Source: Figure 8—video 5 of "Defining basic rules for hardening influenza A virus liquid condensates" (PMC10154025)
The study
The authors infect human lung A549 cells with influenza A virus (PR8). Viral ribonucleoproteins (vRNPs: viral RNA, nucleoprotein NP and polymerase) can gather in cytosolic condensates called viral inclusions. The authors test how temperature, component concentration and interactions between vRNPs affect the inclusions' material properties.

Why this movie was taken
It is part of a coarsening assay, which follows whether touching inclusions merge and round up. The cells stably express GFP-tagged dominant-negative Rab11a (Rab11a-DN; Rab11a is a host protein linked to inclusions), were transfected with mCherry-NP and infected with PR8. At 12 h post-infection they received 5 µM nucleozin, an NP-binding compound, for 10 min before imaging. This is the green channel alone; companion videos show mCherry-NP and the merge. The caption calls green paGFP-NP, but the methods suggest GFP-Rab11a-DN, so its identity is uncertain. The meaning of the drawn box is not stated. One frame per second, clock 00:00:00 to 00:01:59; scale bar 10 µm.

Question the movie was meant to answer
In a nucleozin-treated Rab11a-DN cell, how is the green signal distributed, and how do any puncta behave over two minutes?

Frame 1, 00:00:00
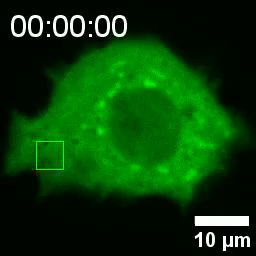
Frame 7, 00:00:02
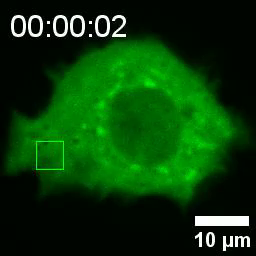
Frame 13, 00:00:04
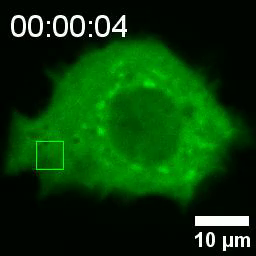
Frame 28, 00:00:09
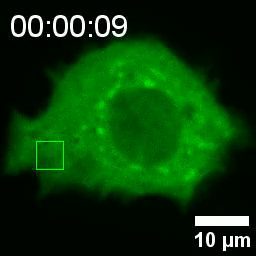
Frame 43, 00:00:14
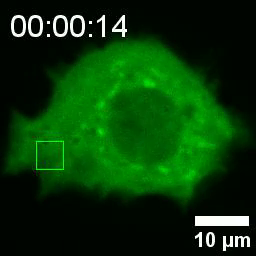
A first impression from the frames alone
Nucleozin-clumped NP and the Rab11a-DN-like label occupy separate places. The boxed cytoplasm holds only diffuse label for the whole movie, and the larger labelled patches stay around the nucleus. According to the notes, the companion NP movie has an elongated clump in this box and many clumps elsewhere, with no raised label over them and no NP enrichment at the main labelled patches. From other work, nucleozin bridges NP and GDP-locked Rab11a does not support inclusions. The inference is that the drug can gather NP without Rab11a membrane, so drug-made aggregates may not be hardened versions of normal inclusions but a membrane-poor class of body. That matters for reading any material-state assay done with the drug. It rests on one cell, and the label identity is inferred.

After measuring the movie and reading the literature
Drug-made flu protein clumps lack inactive Rab11a label
In one flu-infected cell making an inactive form of the membrane-traffic protein Rab11a, a drug gathers viral nucleoprotein into clumps that do not detectably concentrate the inactive Rab11a label, as the source paper's own figure already shows; whether the clumps lack membrane was not tested.

Influenza ribonucleoproteins normally gather with active Rab11a, a regulator of recycling-endosome traffic. Here a cell makes a GDP-locked, GFP-tagged mutant and receives nucleozin, which sticks nucleoprotein (NP) together. The first reader proposed that NP clumps and the mutant label occupy separate places, and that the clumps may be membrane-poor.

First, the limits. No test of membrane content, endogenous Rab11 or mechanism is possible in these movies, and only one drug-treated mutant cell was filmed.

The observation holds if 'separate' means 'uncorrelated'. The three movies of this cell register closely. Its 57 cytoplasmic NP spots are 1.8 times their surroundings in NP, but GFP there averages 0.978 ± 0.009, and 0 of 57 lie outside the range of random positions. The boxed clump is about threefold bright in NP and not raised in GFP. GFP peaks have average NP, and pixel correlation is 0.02, within the null. An average enrichment of 5% would have been detected; 2% would not. Nor do the labels avoid each other: the 2% deficit is within chance, and NP at the brightest GFP patches spans 0.60-1.49. An early pass gave a weak positive correlation, traced to the drawn box.

In one untreated wild-type Rab11a cell, 53-64 NP spots per frame (all but 0-4) exceed GFP 1.05 and correlation is 0.82-0.85, although many random positions there also exceed 1.05. One DMSO mutant cell has GFP patches but smooth NP. The green channel is probably not NP: it is dimmer in the nucleus, where NP is brighter, and Figure 8D names it Rab11a-DN.

The paper already reports this. It says nucleozin bypasses Rab11a and forms 'aberrant inclusions'. Figure 8A shows an NP clump in a treated mutant cell with diffuse Rab11 and calnexin, beside a treated wild-type cell where Rab11 and NP coincide. NP loses solubility in treated mutant cells. Earlier work required active Rab11 for targeting to recycling endosomes, so the missing label is expected. Direct NP linking fits the loss of the drug effect with NP-Y289H virus, but the movie does not test it.

The membrane-poor class is a hypothesis, at 0.35. The mutant is a poor membrane reporter. Both listed Rab11a and calnexin antibodies are rabbit, so Figure 8A's Rab11 panel may be the tag (inference). Figure 10 draws hardened inclusions with Rab11-positive membranes and omits the mutant case. A vesicle marker or electron microscopy would decide. What is left as new is a per-spot measurement in one cell and a likely caption error.

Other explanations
Not mutually exclusive. 1. Clumps contain endogenous Rab11a or other vesicles invisible to the mutant tag. For: the tag is mostly cytosolic; endogenous Rab11a was not separately shown. The Fig 8 legend says Rab11 was antibody-stained, but both the Rab11a and calnexin antibodies listed are rabbit, so the panel may be the GFP tag (inference). Against: nothing direct. About 0.35. 2. Clumps sit on ER. For: vRNPs accumulate at ER sheets without RAB11A. Against: diffuse calnexin at the one inset clump. About 0.15-0.2. 3. Overlap missed through blur, compression or misregistration. Against: checks, and wild-type control. A mean gain under 5%, or a minority of weakly positive spots, is not excluded. About 0.08. 4. Green is paGFP-NP as captioned. Against: r = 0.02 with NP; nuclear/cytoplasmic ratio 0.81 green v 1.66 red. About 0.03. 5. Clumps exclude GFP: 0 of 57 below the random range, z = -1.7. About 0.1.

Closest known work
Nearest: PMC10154025 (source, opened): same result in text and Fig 8A. Left as new here: only the per-spot numbers for one cell; the membrane-poor class is untested. PMC3120830 (opened): vRNP at recycling endosomes requires active/GTP-bound Rab11; no nucleozin in passages read. PMC12286409 (opened): NP signal diffuse or near ER without RAB11A; no nucleozin passage returned. PMC6456594 (opened): GFP-Rab11 WT/DN A549 cells; its reference list names Amorim, Kao and Digard 2013 on nucleozin and vRNP-Rab11, which search did not find and I did not read. PMC10695400 (opened): GFP-Rab11a WT and DN cells; no nucleozin passage returned. PMC10147374 (opened, eLife Insight): nucleozin glues nucleoproteins; DN result not in passages read. PMC3814596 (opened): no match for nucleozin.

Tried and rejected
A check: weak positive correlation (0.10-0.13, null about 0.015 ± 0.054) came with box-line stripes in the stacks; redone with the box located (cols 36-63, rows 141-169). GFP exclusion from clumps: not significant. Avoidance at large GFP patches: rejected, NP spans 0.60-1.49. The first wild-type control used a rough rectangle including nucleus; repeated with the nucleus masked, same conclusion. Fig 5-video 12 was opened but not used: it is a photoactivation series with red in few inclusions. 'Occupy separate places' is narrowed to 'uncorrelated'.

